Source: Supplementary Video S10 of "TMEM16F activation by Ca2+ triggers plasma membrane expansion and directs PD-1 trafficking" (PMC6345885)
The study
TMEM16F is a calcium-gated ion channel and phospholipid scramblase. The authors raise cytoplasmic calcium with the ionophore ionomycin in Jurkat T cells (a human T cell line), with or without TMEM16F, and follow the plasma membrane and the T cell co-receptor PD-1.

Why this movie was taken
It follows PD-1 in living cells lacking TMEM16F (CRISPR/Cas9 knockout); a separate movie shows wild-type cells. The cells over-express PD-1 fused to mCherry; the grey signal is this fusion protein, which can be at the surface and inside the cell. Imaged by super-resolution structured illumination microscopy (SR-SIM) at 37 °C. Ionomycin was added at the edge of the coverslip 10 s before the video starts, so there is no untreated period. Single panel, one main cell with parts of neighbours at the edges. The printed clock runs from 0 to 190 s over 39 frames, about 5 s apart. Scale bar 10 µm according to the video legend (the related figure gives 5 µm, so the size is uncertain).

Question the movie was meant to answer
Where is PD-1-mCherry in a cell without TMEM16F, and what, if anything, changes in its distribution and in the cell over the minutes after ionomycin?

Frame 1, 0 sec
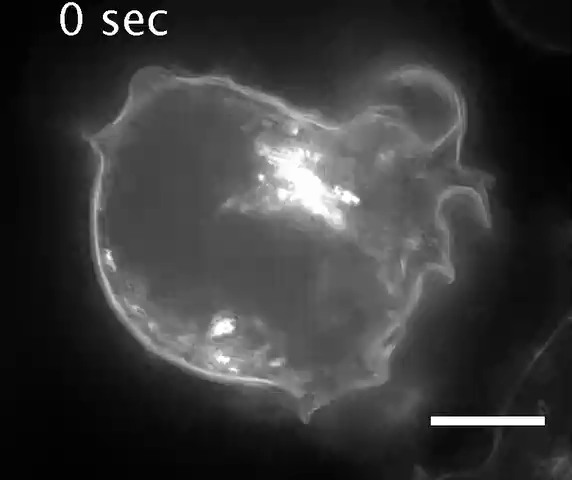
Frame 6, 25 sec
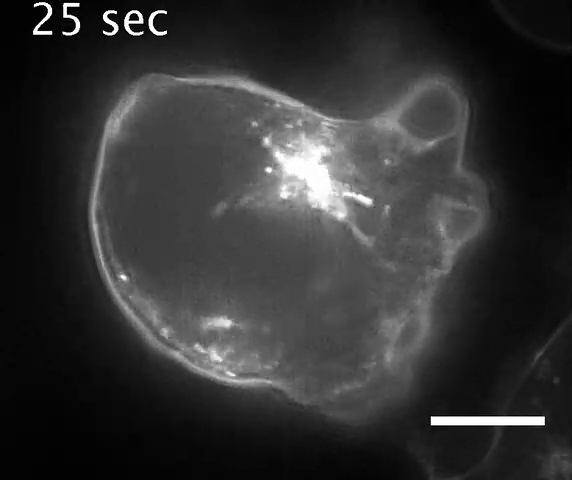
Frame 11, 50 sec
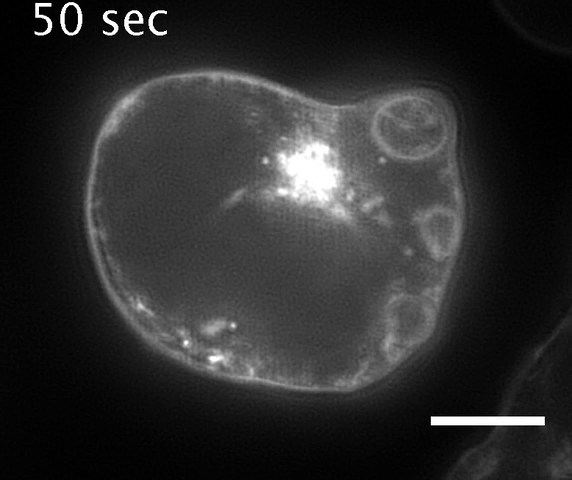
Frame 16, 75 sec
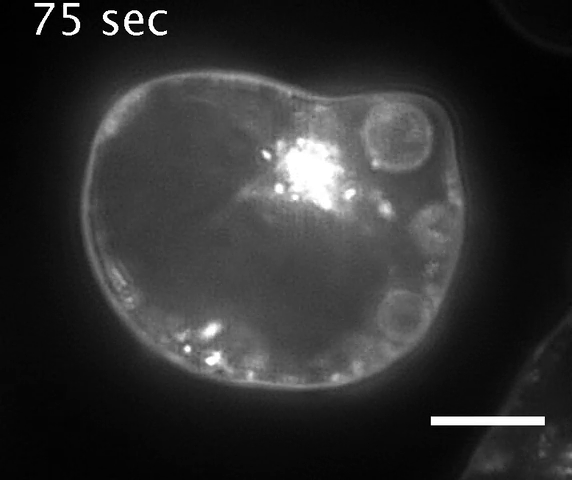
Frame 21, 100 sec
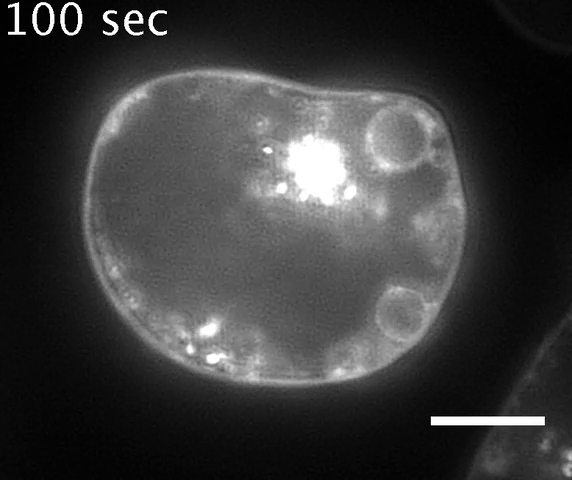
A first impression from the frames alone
Surface folds become three large PD-1-lined vacuoles in under a minute without TMEM16F. Each ring traces back to its own fold. The cup narrows to a ring, the hooked fold curls into a ring by 30-35 s, and the lower paired sheets widen into a compartment by 40-50 s. Meanwhile the outline becomes smooth. Calcium-triggered massive endocytosis in other cells is described as vesicles too small to see being born one by one, so micrometre-scale closure of existing folds would be a different route for PD-1 to leave the surface. The uptake route is inferred; sealing is not shown.

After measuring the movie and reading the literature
Surface folds curl into PD-1-lined vacuoles after ionomycin
In the one filmed T cell lacking TMEM16F, large surface folds round up into three PD-1-lined, micrometre-sized compartments within about a minute of an ionophore treatment, and the paper's own supplement already shows the same sequence with a membrane dye; whether the compartments seal was not tested.

What the movie cannot show comes first. It follows one knockout cell in one plane, with no untreated period and no probe of the lumen. Sealing, dependence on calcium, dependence on TMEM16F loss and the machinery are therefore untested.

What is seen: at 0 s, 10 s after ionomycin, one side of the cell carries large surface flaps rich in PD-1-mCherry. Within a minute that side is smooth and three PD-1-lined rings lie beneath it. All 3 can be followed from surface membrane, but only 1 of 3, the middle one, goes from plainly open to a complete ring in the focal plane, at 30-35 s. The top cup is almost closed at the start and rounds up by 45-55 s. The lower one differs from the first reader's account: a blurred flap from outside the plane joins a single cell edge, the two bound a lens at 20 s, and this rounds by 40-50 s. An unseeded ring search finds well-covered rings in 7 of 9 frames tested here, none at frame 1, and none in 7 usable frames of the wild-type PD-1 movie, though it missed visible rings in one frame. The wild-type cell blebs outward but starts smooth, so it had few folds to close. Two of 3 rings lose their outline before the end.

The best explanation is that flaps curl back and enclose compartments, carrying PD-1 with them. The main rival is a pocket still open above or below the plane; hazy lumens leave this undecided.

The source paper already contains the event. Figure 7D shows this cell with arrows on two of the vacuoles, and the text attributes them to endocytosis during MEND. Figure S4 follows two flaps in FM4-64-stained knockout cells as they curl back and enclose compartments between 8 and 56 s. Figure 2B shows the loss of membrane area and retained dye. Thus the proposed contrast with a MEND too small to see does not hold for the authors' own account of these cells. Only the descent of single PD-1 vacuoles from single folds is unstated.

The geometry matches ruffle closure in macrophages, where PI3K is needed to seal (PMC8355319). In Figure S5A latrunculin leaves the area loss near control, while phalloidin and the dynamin peptide give somewhat smaller losses; this was total area, so it does not settle how large flaps close.

The same bar is called 10 µm in the video legend and 5 µm in the figure; cell width favours 5 µm, giving vacuoles of about 2-3 µm. Real, but already in the source paper.

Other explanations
1. Open pockets or overlapping flaps cut by the focal plane (about 25-30%). For: one plane, lower ring built with an out-of-focus flap, hazy lumens, 2 of 3 rings later lost. Against: coverage 1.00 for the middle and lower rings, separate outer membrane, FM4-64 retention in Fig. 2B (other cells).
2. Ruffle closure or macropinocytosis already under way and independent of calcium (about 15%, may overlap). For: the top cup was nearly closed at 0 s; no vehicle movie. Against: three closures plus smoothing within a minute of ionomycin. Fig. S5A: area loss with latrunculin (about -43%) is close to control (about -46%), but phalloidin (about -32%) and the dynamin peptide (about -36%) are somewhat smaller, so a partial contribution of actin is not excluded (bar heights read by eye). It measures total area, not these vacuoles.
3. Swelling of existing endosomes (under 5%): rings trace to surface membrane.
4. Focus or display artefact (under 5% for the rings; may explain part of the later fading): focus and scaling vary, but rings keep identity over many frames.

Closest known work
Nearest: PMC6345885, the source paper (opened; searched passages and figures above). Same: flap-to-compartment in knockout Jurkat cells with membrane dye, and PD-1 in large vesicles of this very cell. Left as new: only the tracing of PD-1 vacuoles to individual folds, in one cell.
- PMC8355319 (opened, searched passages): macrophage macropinosomes form by curling or colliding ruffles and need PI3K to seal. Same geometry; other cell and trigger.
- PMC8371123 (opened, searched passages): TMEM16F-null cells undergo MEND on calcium rise; no fold closure seen in those passages.
- PMC3839538 (opened, searched passages): calcium MEND in BHK cells, >50% of membrane into vesicles just below the surface; no fold-derived vacuoles found there.
- PMC11757119 (opened, searched passages): MEND linked to 2.9 µm sac-like compartments in dendritic cells, which stay connected to the outside; other trigger.
- PMC4303308 (search result only): calcium influx and endocytic vacuoles in pancreatic acinar cells.

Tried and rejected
- A first blind ring scan was too coarse, missed obvious rings and timed out before the wild-type movie; two earlier versions failed. Replaced by a check, which recovers the rings. In a check, wild-type frames 18 and 24 were discarded because the mask took the printed clock; frame 20 of the main movie is a miss.
- The seeded tracker locks onto unrelated texture after about 70 s (middle) and 140 s (top).
- Distance of rings to the outline used fixed centres and does not establish detachment.
- Lumen brightness as a test for external fluid failed because of haze.
- Rejected: the lower vacuole as widening of a pocket visible at the start.
- Rejected: that MEND in these cells is presented only as vesicles too small to see (Fig. S4).

